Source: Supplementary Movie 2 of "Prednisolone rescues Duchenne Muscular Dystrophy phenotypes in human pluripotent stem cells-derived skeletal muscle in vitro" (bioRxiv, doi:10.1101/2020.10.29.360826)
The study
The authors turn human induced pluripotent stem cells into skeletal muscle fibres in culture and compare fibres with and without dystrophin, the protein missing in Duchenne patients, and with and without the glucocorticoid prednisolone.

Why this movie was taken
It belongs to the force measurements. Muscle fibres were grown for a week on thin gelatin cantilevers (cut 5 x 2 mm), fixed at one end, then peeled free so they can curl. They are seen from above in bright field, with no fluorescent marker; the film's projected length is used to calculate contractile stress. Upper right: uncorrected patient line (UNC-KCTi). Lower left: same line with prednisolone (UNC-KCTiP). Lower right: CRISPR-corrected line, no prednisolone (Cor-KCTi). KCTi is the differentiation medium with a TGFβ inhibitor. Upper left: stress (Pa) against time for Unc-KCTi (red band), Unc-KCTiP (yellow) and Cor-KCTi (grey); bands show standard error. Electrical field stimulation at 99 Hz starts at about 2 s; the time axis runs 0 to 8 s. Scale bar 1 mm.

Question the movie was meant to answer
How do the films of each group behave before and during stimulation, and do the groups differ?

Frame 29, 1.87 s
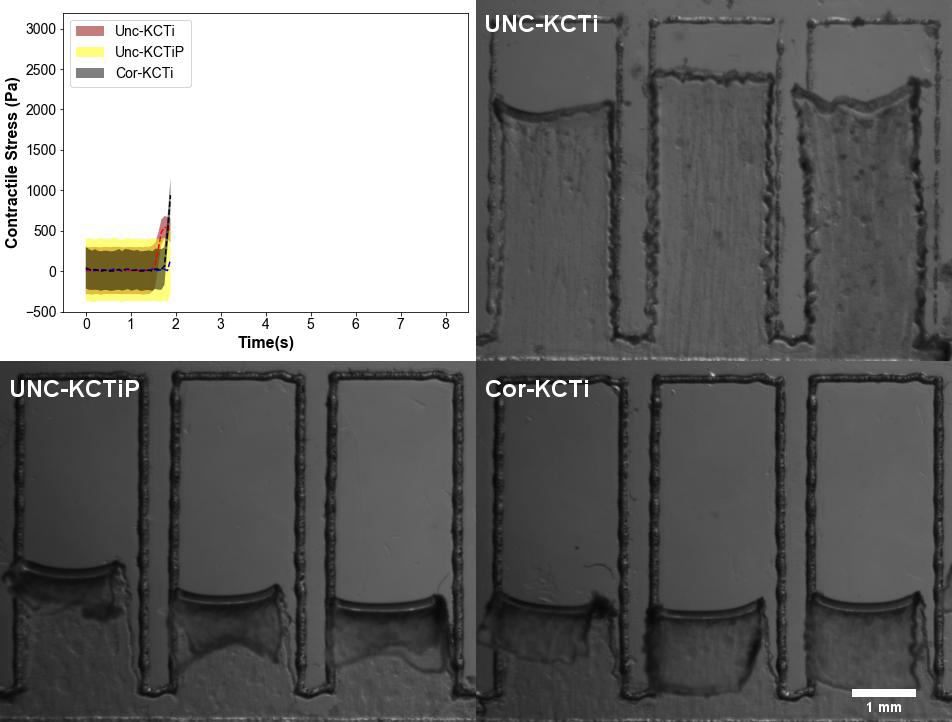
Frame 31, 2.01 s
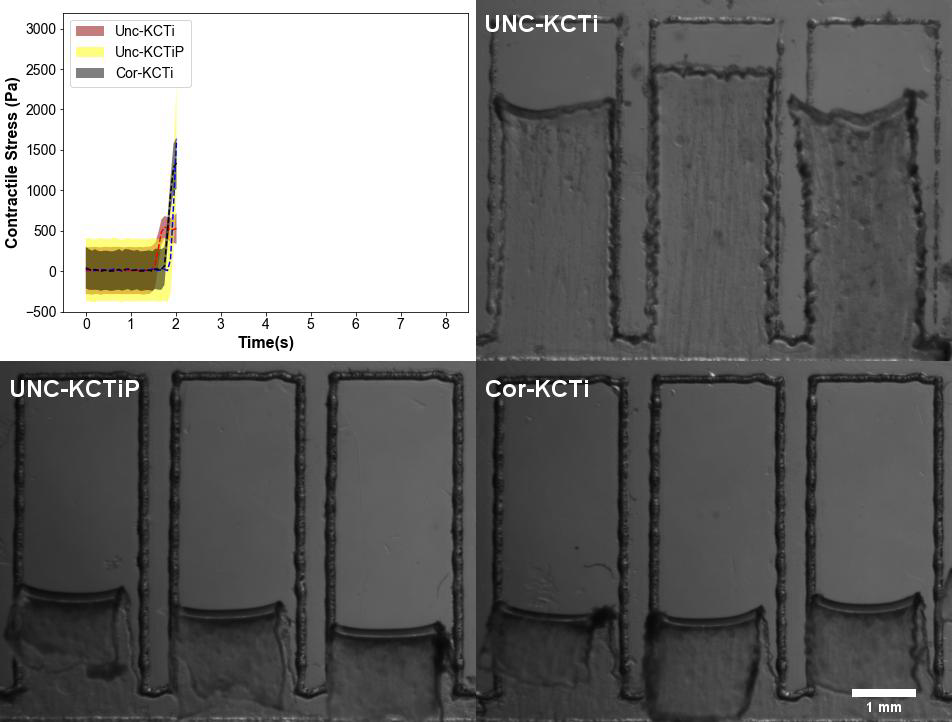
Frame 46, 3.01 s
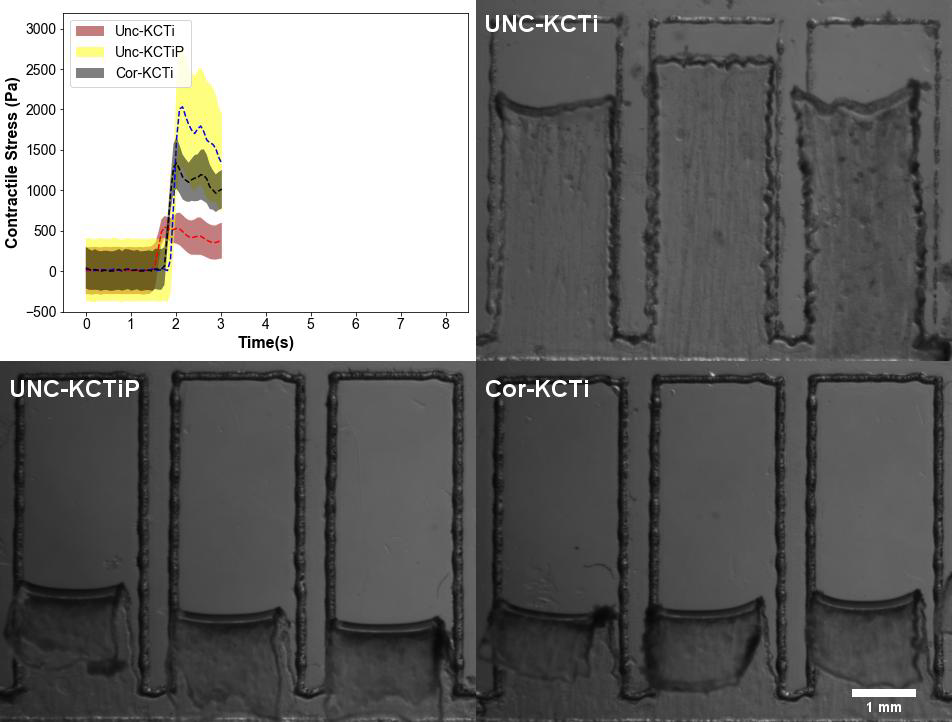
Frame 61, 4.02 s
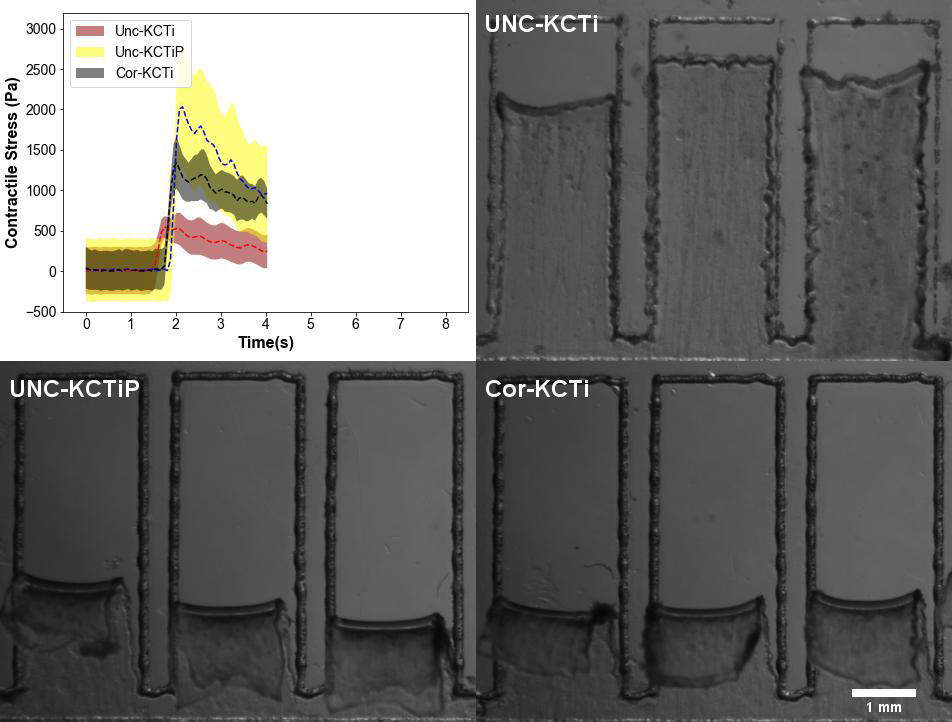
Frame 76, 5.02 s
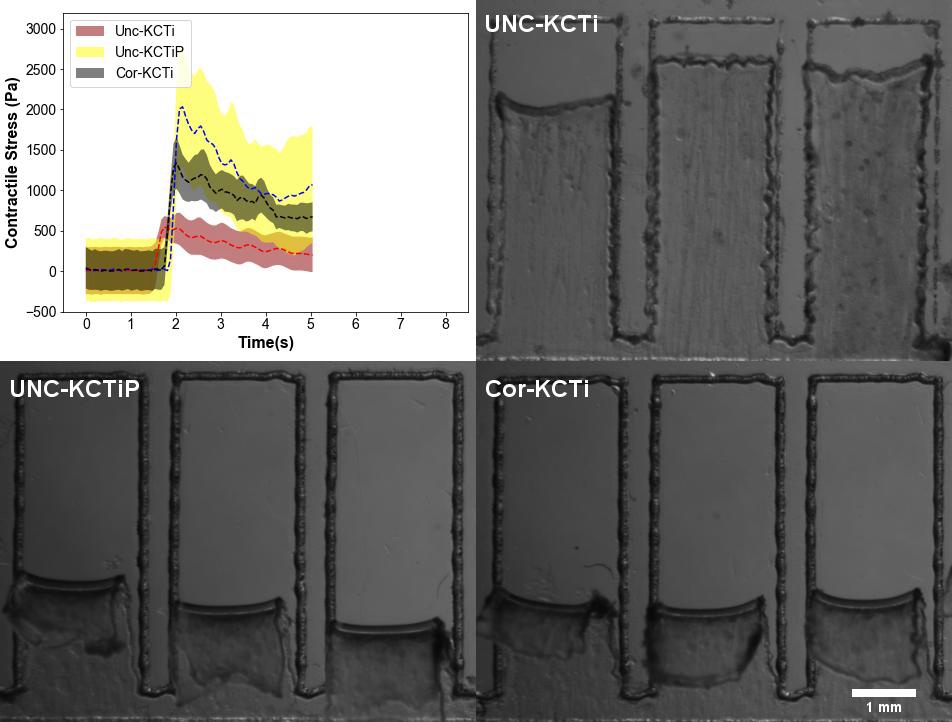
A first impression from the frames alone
Untreated films that rest most extended contract most, and the group error band narrows while they contract. Seen: at rest the leftmost untreated film is the most shortened and the rightmost among the most extended. On stimulation the leftmost barely moves (under 0.1 mm), the middle shortens by about 0.3 mm and the rightmost by about 0.8 to 1 mm, which brings its edge close to the leftmost film's length. The untreated error band narrows from roughly ±290 Pa at rest to about ±225 Pa near 2.5 s, and is about as wide as at rest by the end, when evoked stress is gone. A very uneven evoked response should widen the spread between films unless evoked stress is larger where resting stress is smaller. Inference: each tissue may have a limited total tension, so those already carrying standing tension have less left to add. Alternatives: shortened fibres work at a poorer sarcomere length, stiffer or matrix-rich films both hold curl and resist more bending, or the pattern is chance in three films. The notes report the unevenness but not its inverse link to resting length. Prednisolone-treated and corrected films are strongly curled and contract most, so the rule would apply within the untreated group only.

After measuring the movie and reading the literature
Error-band narrowing reflects one film among three
Of three untreated patient muscle films the flattest at rest shortens most, but the narrowing error band only re-plots those same films with their resting curl left in, and the 19 films visible in two movies show no general rule that flatter films contract more.

The movie asks whether dystrophin-deficient muscle films contract less and whether prednisolone or gene correction restores force. The first reader noticed that, of three untreated films, the flattest shortened most, and that the group's error band narrowed during contraction.

What cannot be tested comes first: paired resting and evoked values for the other films are not published, and fibre coverage, stiffness, adhesion and sarcomere length are not shown. The cause of the differences is therefore open.

The observation is real. The left, middle and right films shorten by 0.11, 0.30 and 1.11 mm. With the authors' formula, resting stress is about 2.4, 1.5 and 1.2 kPa and evoked stress 0.12, 0.43 and 1.47 kPa. But the middle and right films rest only 0.16 mm apart and differ 3.7-fold, one giving a brief twitch and the other a sustained contraction. With n = 3, p = 0.38.

The band looks like group-level support but is not. The spread of raw stress over the visible films reproduces it in 3 of 3 groups. For the untreated films it gives 296 Pa at rest, about 150 early and 220-280 later, against about 290, 136 and 170-223 plotted; it runs up to 27% high. For the other two groups, fixing the base line from the resting band alone predicts later mean and spread, whereas spread of evoked stress alone does not. A fourth film outside the view is possible. The band therefore includes resting curl, contrary to the per-cantilever subtraction described in Methods. Shuffling the three evoked traces among the three films narrows the band at 2.5 s in 2 of 6 arrangements, so narrowing is weak evidence.

A limited total tension is not supported. The middle film starts low and peaks at only 1.9 kPa. Prednisolone films rank the opposite way; corrected films are weakly inverse. In Movie 1, flat and curled untreated mutant films all barely respond, while curled wild-type and flat prednisolone films respond strongly. Over 19 films rho is 0.05.

Evidence against my reading: seven untreated mutant films give r = -0.72, p = 0.066, and six without the right film -0.80, p = 0.057, across three lines. The left and middle films alone also produce a brief dip. Figure 4o-q narrows mildly in all three patient-line groups, though wild-type and DMD I bands widen.

Nearest known work opened, PMC4725954, already separates resting from twitch stress in cardiac films. What remains is a caution: Movie 2's bands are not uncertainty of evoked stress.

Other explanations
Fixed total tension ceiling (about 5%). For: U1 and U3 peak at similar totals, about 2.5 and 2.7 kPa. Against: U2 starts low and peaks at about 1.9 kPa; prednisolone films rank the opposite way (r=+0.95, n=3); 19 films overall rho = 0.05, within-group r = 0.02. Partly for: corrected films r about -0.4, n=3.
Poor sarcomere length in curled films (about 5%). Against: treated-patient, corrected and wild-type films (8 of 8) rest more curled, 4-6 kPa, and evoke 0.7-3.7 kPa. Sarcomere length not measured.
Stiff or matrix-rich film holding curl (about 10% as a contributor to U1): not testable; the formula assumes one thickness and stiffness.
Projection geometry: a near-flat film shows less projected change per unit curvature, so it works against U3's large movement (inference from x = r sin(L/r)).
Adhesion of U1: not tested; it makes a small transient.
Films dropping out or smoothing: unneeded, since fixed three-film membership reproduces the band; smoothing might explain the reconstruction running high (untested).

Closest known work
Source preprint (opened): same films and bands; no resting-versus-evoked analysis found.
PMC4725954 (passages opened), nearest known: cardiac muscular thin films, separating diastolic, systolic and twitch stress (twitch = peak systolic minus diastolic) with a modified Stoney equation. Same assay logic, different tissue; passages read give no resting-versus-twitch correlation. What is left as new is only a reading note on how Movie 2's band was built.
PMC2883552 and PMC10520681 (search listings only, not opened): rat muscle on silicon cantilevers; magnetic films that set loading.
Nesmith et al. 2016, cited by the source, was not found in search and not opened.

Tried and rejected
Drift or jitter (resting edges stable). Smoothing or dropout as the cause of narrowing (unneeded). Projection geometry (wrong direction). Covariance from published bands plus bars (impossible for DMD I). First tracking of one Movie 1 film (DMD II + prednisolone, right) failed at rest and was redone. Movie 1 two-film SE was not matched to its bands, which use the whole chip. Absolute stress in curled films depends on base line; varying it changed sizes, not within-group signs.

